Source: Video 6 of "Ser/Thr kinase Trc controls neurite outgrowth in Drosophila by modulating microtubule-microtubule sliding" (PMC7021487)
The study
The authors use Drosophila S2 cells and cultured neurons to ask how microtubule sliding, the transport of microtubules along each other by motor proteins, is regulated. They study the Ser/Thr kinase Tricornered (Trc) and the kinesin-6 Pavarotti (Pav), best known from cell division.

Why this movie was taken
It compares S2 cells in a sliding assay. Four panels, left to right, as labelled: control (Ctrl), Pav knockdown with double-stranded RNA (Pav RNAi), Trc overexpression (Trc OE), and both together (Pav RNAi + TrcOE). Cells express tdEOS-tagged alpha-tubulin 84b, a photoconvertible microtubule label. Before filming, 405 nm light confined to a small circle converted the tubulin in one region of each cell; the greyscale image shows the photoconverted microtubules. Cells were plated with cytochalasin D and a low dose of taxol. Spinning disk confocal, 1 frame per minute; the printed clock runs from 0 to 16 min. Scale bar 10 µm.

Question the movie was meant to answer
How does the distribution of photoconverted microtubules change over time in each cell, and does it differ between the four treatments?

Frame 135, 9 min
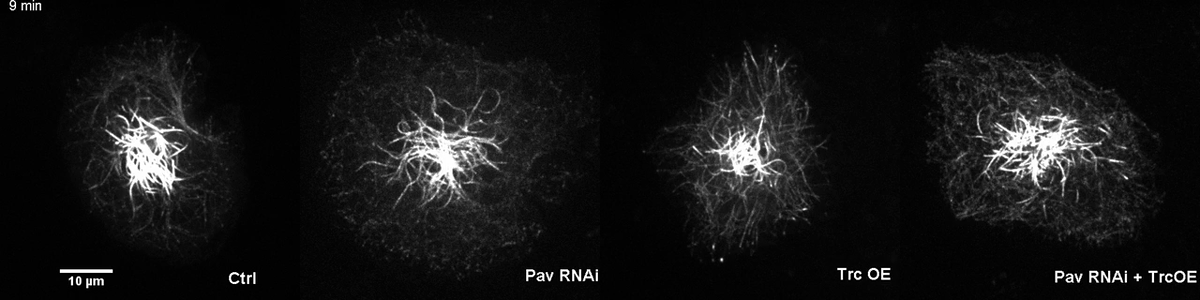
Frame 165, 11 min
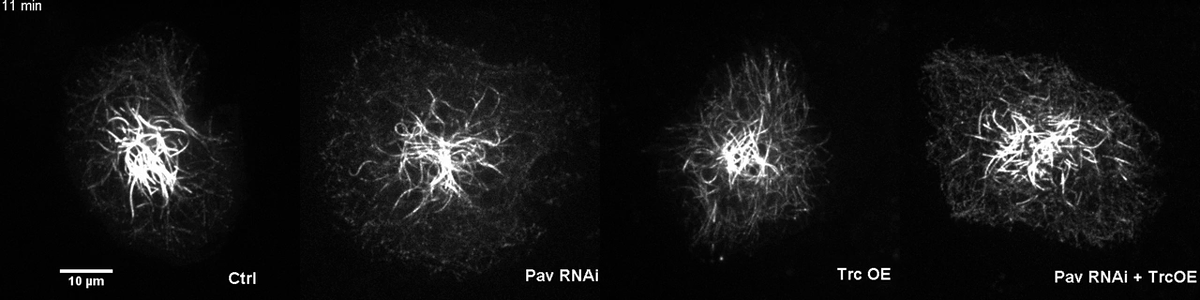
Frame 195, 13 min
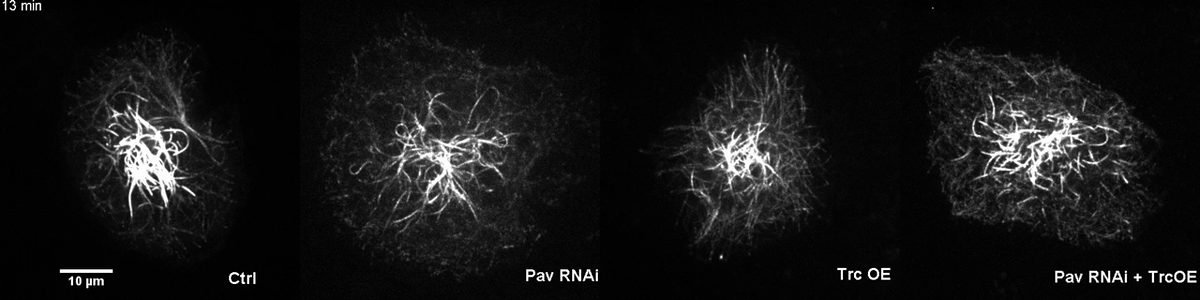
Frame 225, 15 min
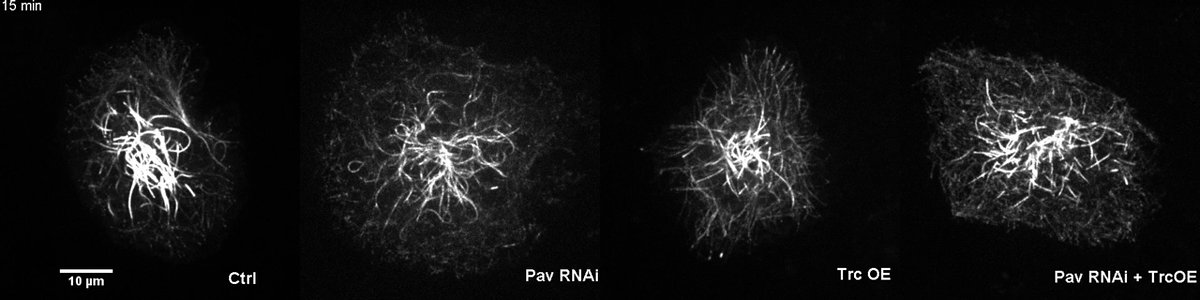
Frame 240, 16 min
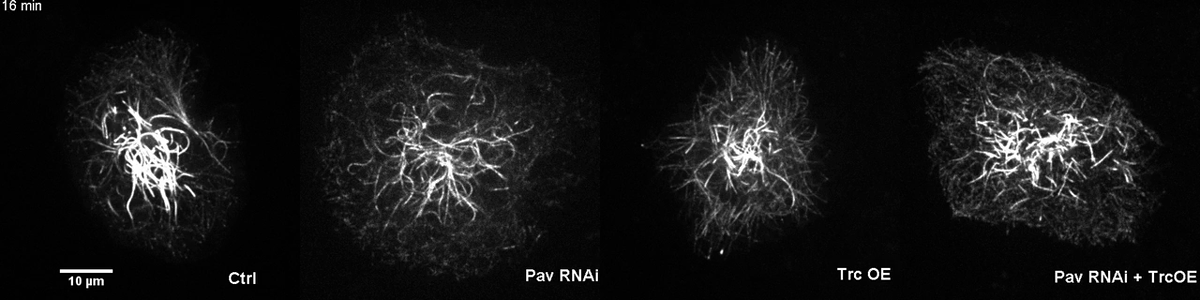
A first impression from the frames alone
A free S-shaped microtubule segment parks and keeps its bends for about 6 min. Seen: after lying free at 10 min, a sinuous segment stays near the same place with its curvature largely kept to 16 min, with part of it at or beyond the close-up border. Known: an isolated microtubule in fluid is elastic and should straighten almost at once when end forces are released. Inference: the segment must be held at several points along its length, by crosslinkers, static motors or the unconverted network, or its lattice is permanently bent. Pav was knocked down here, so the holding is probably not mainly by Pav. This suggests two kinds of restraint: one that keeps filaments in the patch and another that traps them after export.

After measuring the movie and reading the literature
A microtubule piece curls into a ring, not parked
One bent piece of microtubule that looked parked near the edge of one Drosophila cell in fact moved along its own length until it closed into a ring about 2.7 µm across, and it may then have slid out facing back toward the cell centre.

One segment in one Pav RNAi cell was followed over six one-minute steps. It is real, but not parked. At 9 min a filament reaches left from the photoconverted core; by 10 min a sinuous piece about 7 µm long lies apart from it. It goes from an S to a hook, a teardrop, a closed ring about 2.7 µm across at 15 min, and a hook facing the other way at 16 min. Its ends go from 5.1 µm apart to 0.4 and back to 4.9 µm, with little change in traced length or brightness.

What did not fit comes first. Fluorescent speckles support translation at 3 of 6 steps and fail at the two largest. Drift correction improved four steps and worsened two. The first step fits only to about 2 px. At 16 min the path where the front should have arrived was no brighter than at 15 min (61 against 65), so another filament may make up that part. Brightness order along the filament gives conflicting answers and also errs at steps where geometry is clear.

What fits: sliding the contour along itself explains 13>14 and 14>15 to 0.5-1.4 px with or without drift correction, against 7.5 and 3.5 px with no shift, and this survives jittered re-tracing. The upper arc brightens as the rear arm and then the lower strand empty. I keep the claim that the ring closes mainly by axial motion (about 75%); sliding out of it head-first is less secure (about 60%).

Cause is untested. Kinesin-1 driving and lateral confinement by neighbours or a curved rail are inferences. The first reader's view that the segment is held along its length is plausible, but the hold must let the filament move. A second trap after export, and any role or exclusion of Pav, are untested; I did not check knockdown extent. A longer, unconverted microtubule may continue beyond the visible ends.

The ring-forming slide was seen in 0 of 4 other movies at overview level. The one filament traced there, a hook in the Trc RNAi cell, drifts with its bend roughly kept.

Fig. 3A shows this cell at 0 and 16 min only, and the passages read report a population rate. The nearest opened work, PMC4790857, already shows tangential transport with lateral restraint bending microtubules in cells. What remains new is one ring-closing segment.

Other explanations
1. Static parking by crosslinkers (under 5%): end-to-end 5.1 > 0.4 > 4.9 µm.

2. Permanent lattice bend carried rigidly (about 5%): rigid residuals 4.11 and 6.79 px at 13>14 and 15>16 speak against; but 10>11 and 14>15 are only slightly worse than axial (2.46 vs 2.21, 1.34 vs 1.03 px), so those two steps alone do not exclude it.

3. Lateral bending or buckling against a pinned point instead of sliding through the bend (about 15% for 10>15): favoured by the loose early fits and the speckle failures; against it, the rear arm shortens as the front arc fills.

4. Ring flips, springs open or is joined by a second filament at 15>16 (about 40% for that step): for, exit box not rising, coarse brightness order reversed (0.30 forward, 0.54 reverse); against, reverse-order geometry fits badly (5.44 vs 0.47 px) and fine brightness order is forward (0.84 vs 0.13; 0.46 vs -0.43). The fine-order test is weak: it chose reverse at 11>12 (0.56 vs 0.64) and 13>14 (0.39 vs 0.65), where the geometry is clearly forward.

5. Growth at one end and loss at the other (about 5-10%): near-constant length and old converted label argue against, but speckles do not settle it.

6. Out-of-focus or unconverted continuation of a longer microtubule, or a link to the core: not excluded; intensity beyond the rear end is 30-55 at 10-13 min in haze.

7. Drift, saturation, repeated frames: not the cause of the shape change.

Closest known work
Nearest opened: PMC4790857. In LLC-PK1 cells, photobleach-marked microtubules bend by tangential, dynein-dependent transport toward transient pinning points (typically 20-40 s), with lateral friction limiting rotation. Same: axial transport plus lateral restraint makes bends. Differs: growing microtubules and local buckles. Left as new: one short segment closing into a ring by axial motion in an S2 cell, and possibly leaving it.

PMC9719553 (opened): taxol microtubules gliding on kinesin-1 in vitro reach high curvature, often unpinned. Same: gliding while strongly curved. Differs: on glass.

PMC7021487 (opened): same movie, population sliding rate only.

PMC8866476 (abstract only): path and filament persistence length in gliding assays. PMC4739764 (abstract only): kinesin-1 sliding in Drosophila neurons.

Ten searches of titles and abstracts; absence from them is not proof of absence in print.

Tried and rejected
- Drift correction: improved 10>11, 13>14, 14>15 and 15>16, but worsened 11>12 (0.55 to 1.70 px) and 12>13 (0.97 to 1.08 px), so the drift estimates are themselves uncertain.
- Speckle translation test: supports 3 of 6 steps, fails at the two largest; not used as proof.
- Brightness-order test: reverse preferred at 2 of 6 steps in the fine version and at 16 min in the coarse version; weak.
- Exit-path box: no rise at 16 min; counts against the exit.
- Tracing used hand-placed waypoints and my choice of head end; jitter tested ±1 px only.
- Second ring in the same cell (x about 400, y about 128, 7-16 min): too crowded to trace.
- Trc RNAi hook, Video 1: axial fit poor (6.65, 4.03 px), rigid 1.01 and 1.27 px. Its traced length changed (39.5 to 44.5 px), its scale bar was not measured, and that rigid fit also allowed mirror images.
- Treatment comparison: not attempted.

